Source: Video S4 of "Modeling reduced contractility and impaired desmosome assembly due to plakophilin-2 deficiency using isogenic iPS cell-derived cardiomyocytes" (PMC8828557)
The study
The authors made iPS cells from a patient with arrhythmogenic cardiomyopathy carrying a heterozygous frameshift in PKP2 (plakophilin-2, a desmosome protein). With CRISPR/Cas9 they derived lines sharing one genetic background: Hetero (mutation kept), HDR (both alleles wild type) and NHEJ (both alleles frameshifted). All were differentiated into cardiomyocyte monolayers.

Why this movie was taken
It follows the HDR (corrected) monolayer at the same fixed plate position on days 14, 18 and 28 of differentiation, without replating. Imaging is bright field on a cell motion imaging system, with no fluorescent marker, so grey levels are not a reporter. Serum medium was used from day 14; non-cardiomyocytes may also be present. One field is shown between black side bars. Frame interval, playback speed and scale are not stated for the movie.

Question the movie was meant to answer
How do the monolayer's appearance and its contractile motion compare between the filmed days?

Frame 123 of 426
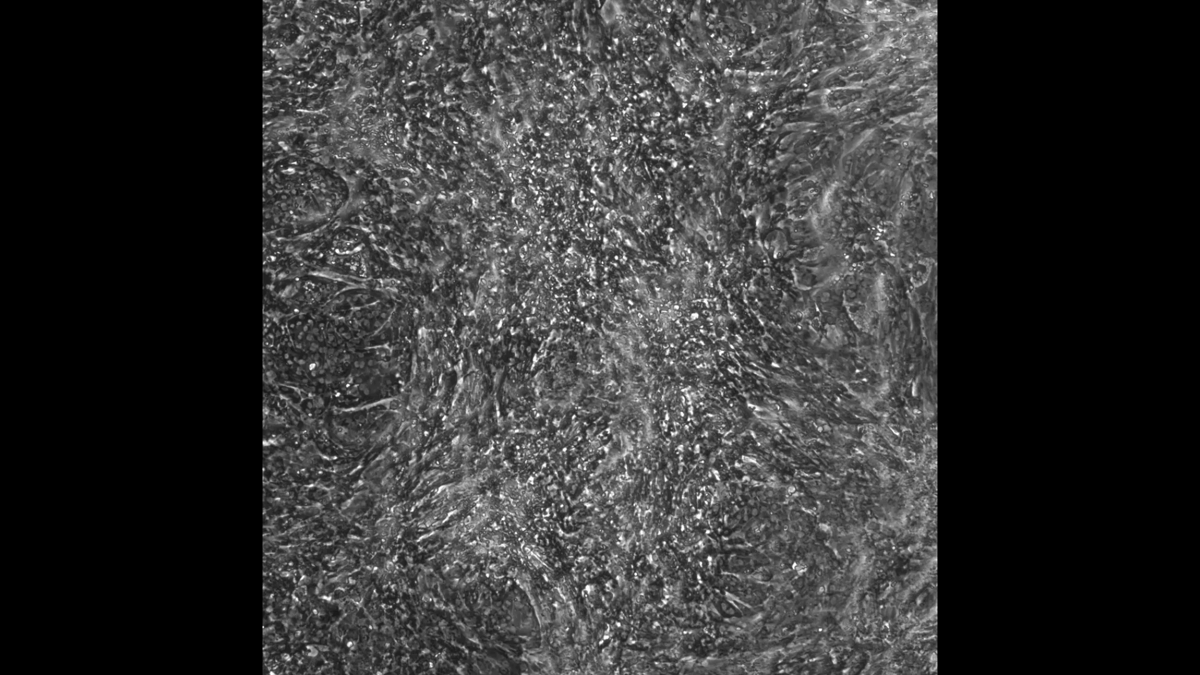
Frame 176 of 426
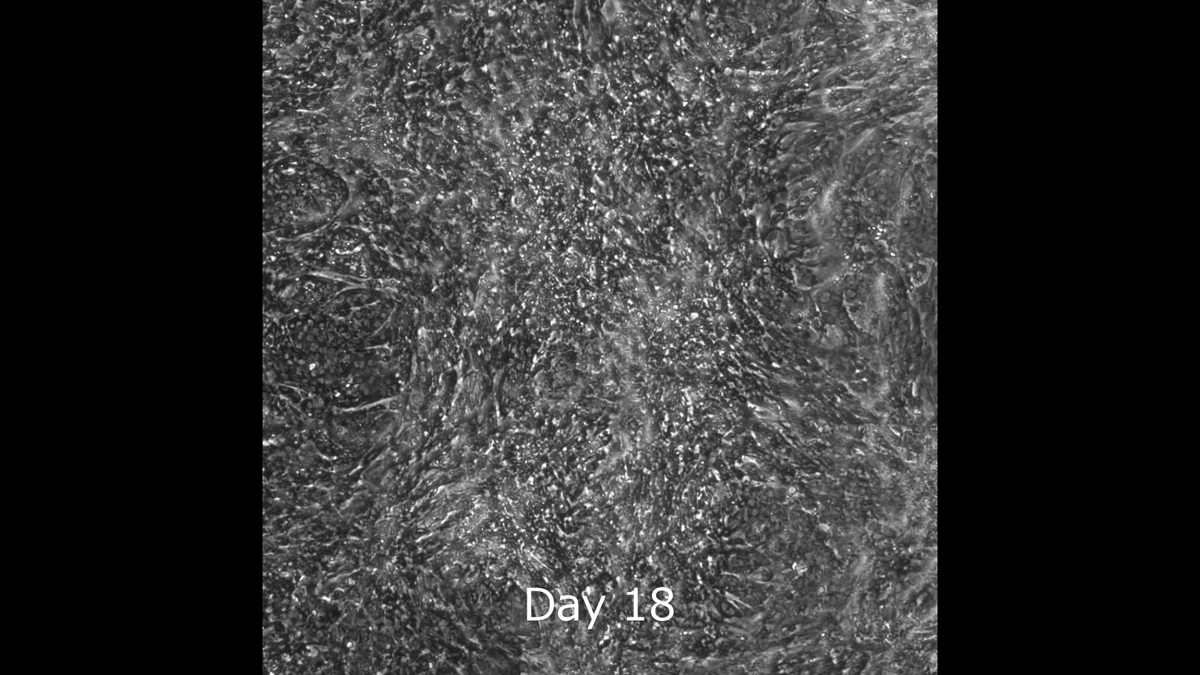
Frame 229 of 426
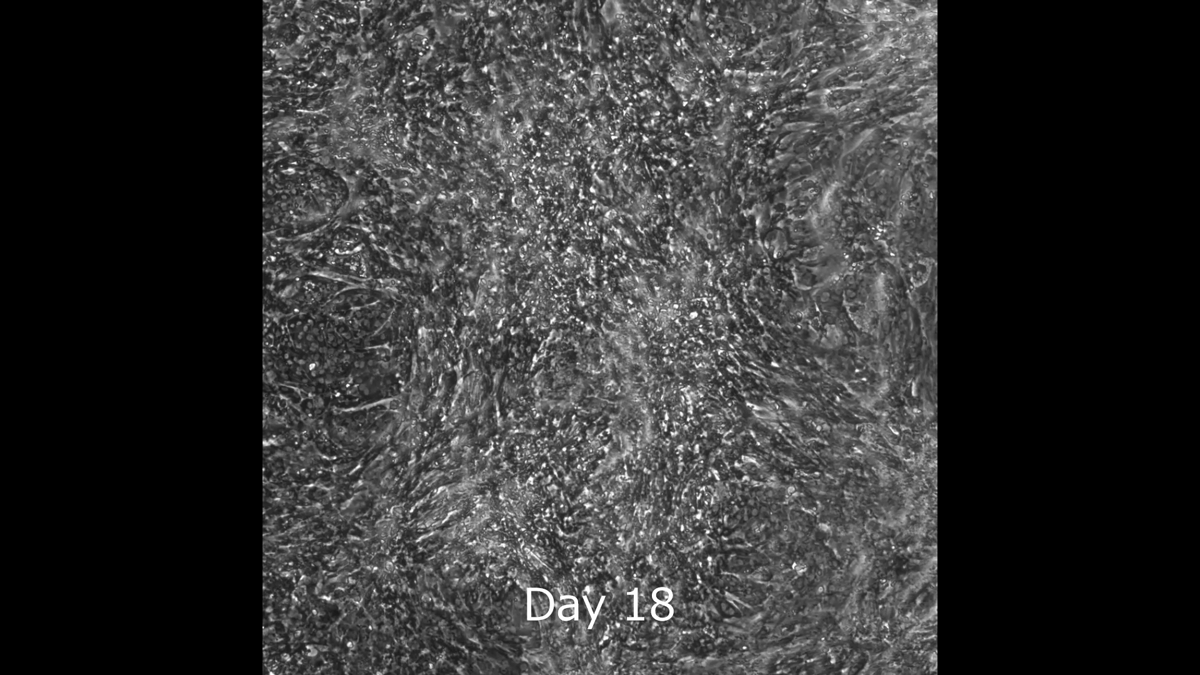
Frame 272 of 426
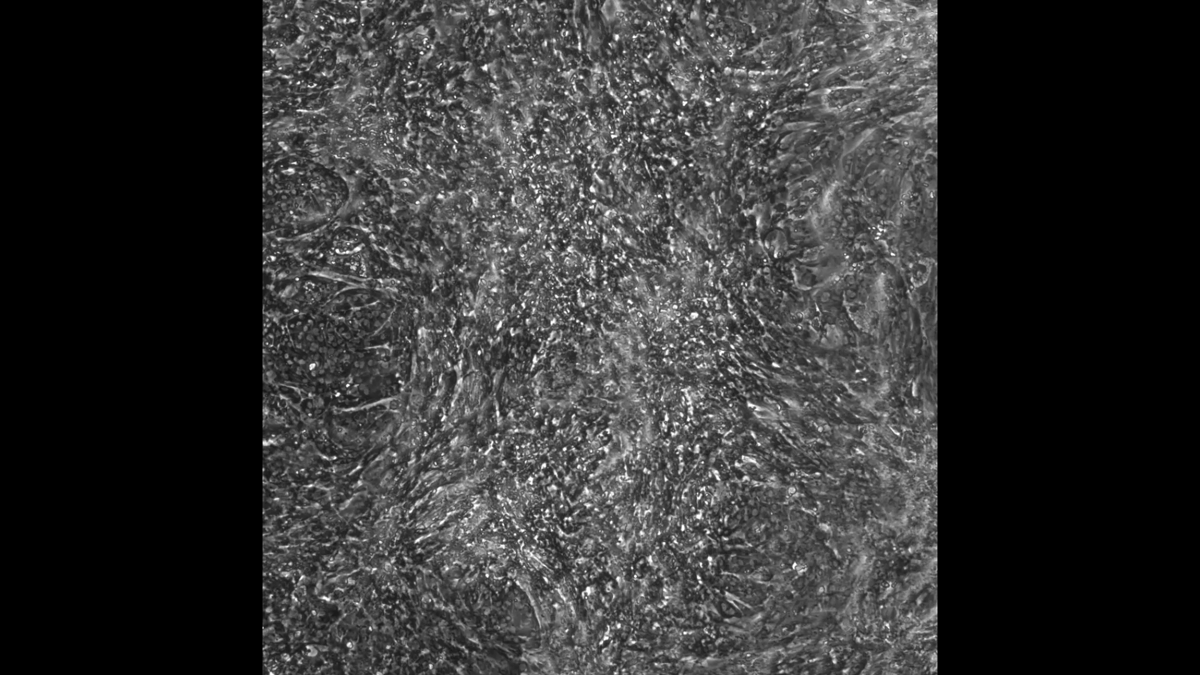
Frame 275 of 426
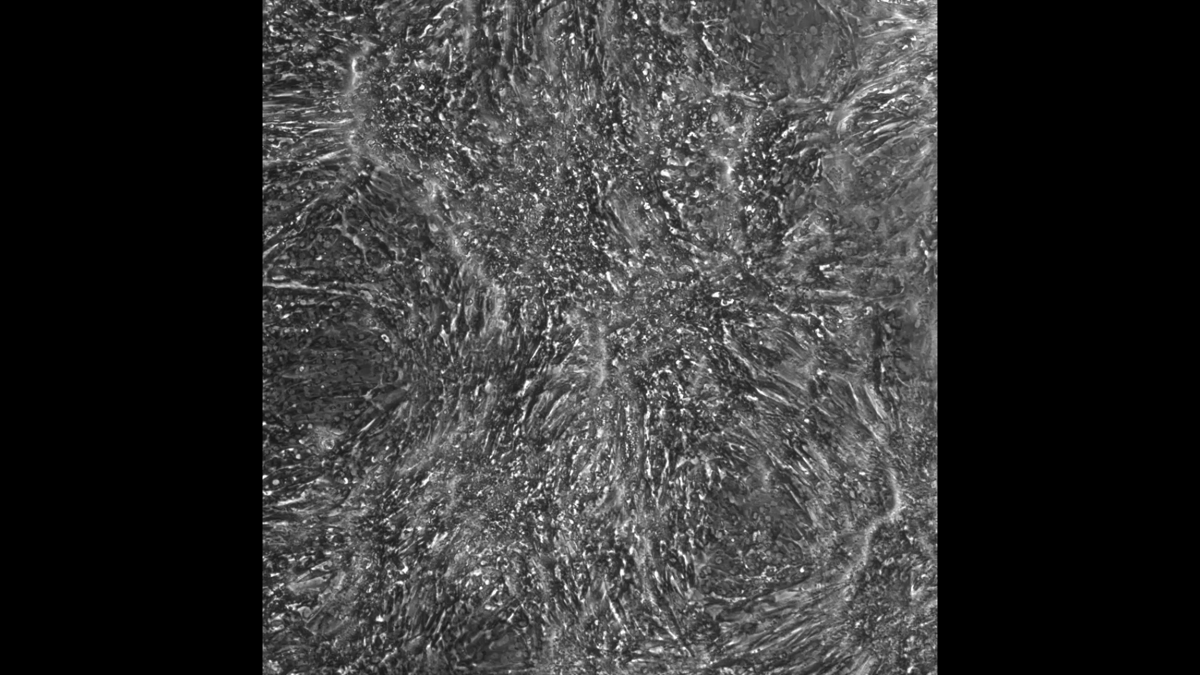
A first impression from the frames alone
The first stroke of the centre reverses direction between day 18 and day 28. Frames (motion reported in the notes): on days 14 and 18 the centre is first drawn toward one end of the sheet, but on day 28 the fast stroke goes away from that end and toward the flank with the sinuous ridge, while beat interval stays nearly the same as on day 18. Inference: the earliest contracting site may have moved, the balance between competing regions may have flipped, or new stiff ridges may have redirected the recoil. A rhythm preserved while its mechanical direction reverses separates pacemaking from the pattern of pull.

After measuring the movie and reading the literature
Contraction order changes sides in one heart-cell field
In one field of beating human heart cells filmed on three days, the middle is first tugged upward on days 14 and 18 but to the right on day 28, and the right side then shortens before the top instead of after it; whether the electrical signal also changed course was not tested.

The test that would decide the cause, voltage or calcium mapping with pacing, cannot be run on this movie, and one mechanical check came out against a clean reading. What follows is about contraction, seen in one field with one short clip per day.

A sheet of heart muscle cells from corrected patient stem cells beats together. A part that shortens early pulls its relaxed neighbours toward it. The first reader saw the centre pulled one way on days 14 and 18 and another way on day 28.

That is real. The centre's first stroke is up on day 14 (5 of 5 beats, 102-104 deg), up-left on day 18 (9 of 9, 124-132 deg) and right on day 28 (9 of 9, -10 to -12 deg). The stroke is about one pixel, but a second method agrees and the inert left flank hardly moves. It is a turn of about 138 deg rather than an exact reversal. The field was not rotated or mirrored. The beat period is 15.8 frames on day 18 and 15.4 on day 28, but 22.8 on day 14.

The order of shortening changes too. The top shortens before the right side in 13 of 13 beats on days 14 and 18 and in 0 of 9 on day 28. Fronts head down, down-right and left, and motion onset turns with them. So the centre is first drawn toward the side that shortens first. This favours the first reader's 'earliest contracting site moved'.

It does not establish it. Plane fits are only moderate without trimming outliers (R2 0.26-0.43). On days 14 and 18, 81-91% of patches are stretched before they shorten, and without them day 18 no longer points the same way; only day 28 broadly holds. Passive mechanics may therefore shape the earlier pattern. Rigid plastic can do this with identical action potentials (PMC9299844), and contraction order can depart from electrical order in such sheets (PMC7511828). I put an electrical change of side at about even odds.

It was not repeated. The null line enters from the right on both days 18 and 28, and the heterozygous line could not be resolved. Nothing can be said about genotype or maturation.

The paper plots velocity, distance and propagation speed, not direction or entry side, for this line. Wandering leading sites are known, and motion direction following the stimulated site is known. What is left is one example across days. Repeated same-day clips with calcium mapping would separate lasting change from ordinary wandering.

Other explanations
1. Rotated or mirrored field: rejected (<5%). The identity orientation matches best in 3 of 3 day pairs (0.82, 0.68, 0.64). The next is an up-down flip (0.60, 0.59, 0.52), which would not turn up into right.

2. Stage shake, drift or codec artefact: rejected (<2%). Left flank still, repeats in 23 of 23 beats, two methods.

3. Reversed playback on day 28: unlikely (<3%). The centre rises in 4-5 frames and falls over about 7.

4. Unchanged electrical entry; strength, stiffness or ridges turn the pull: about 30%, raised after a check. For: widespread pre-stretch on days 14 and 18; tissue remodels visibly; rigid plastic yields multiphasic contraction with identical action potentials (PMC9299844). Against: motion onset is graded across the field and its direction also turns, which is not expected if activation were the same and only passive mechanics changed. No mechanical model was run.

5. Unchanged electrical order with altered local contraction delays: about 15%. Precedent in PMC7511828; not testable here.

6. Ordinary wandering of the leading site, caught by one 5-10 beat clip per day: included in the favoured cause and probably its commonest form. It speaks against any claim of maturation.

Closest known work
Nearest, opened in passages: PMC7511828. hiPSC-CM sheets with motion vectors and field potentials. Same: vector directions of contraction depend on the paced site, and contraction starts around it. Differs: imposed pacing, not change over days. It also found that spontaneous contraction order need not match electrical order, which limits my reading.

PMC8920264 (opened): pacemaker translocations in 2D stem-cell-derived cardiomyocytes on electrode arrays; across consecutive beats, electrical.

PMC9541716 (opened): murine cultures; activity starts at the edge and the origin switches often; slowness vectors.

PMC4452796 (opened): one to several activation sites within 30 s in neonatal rat monolayers.

PMC9299844 (opened): multiphasic contraction on rigid substrates despite identical action potentials; supports rival 4.

Left as new: one example of the first-stroke direction and mechanical order differing between days at one fixed position. Not found in the searches made.

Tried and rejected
- Frame differencing: timing only.
- Rotation or flip, drift and reversed playback: rejected.
- First phase correlation failed on a library argument; redone.
- Hetero 'weak repeat' from checks: withdrawn, since it depended on the rest frame.
- Trimmed R2 values: replaced by untrimmed ones.
- Pre-stretch exclusion and 20% shortening onset: day 28 direction stays with pre-stretch excluded at the default rest frame, less so at an earlier one (-110 deg, R2 0.21, at the lighter smoothing); days 14 and 18 leave too few blocks to settle it.
- Day 28 rest frame is not fully still: lower-left onset 0.6 and right 0.0 frames, so earliest onset times are approximate.
- Conduction velocity not quoted, playback rate unknown.
- Bottom quarter left out because the moving caption corrupts flow.

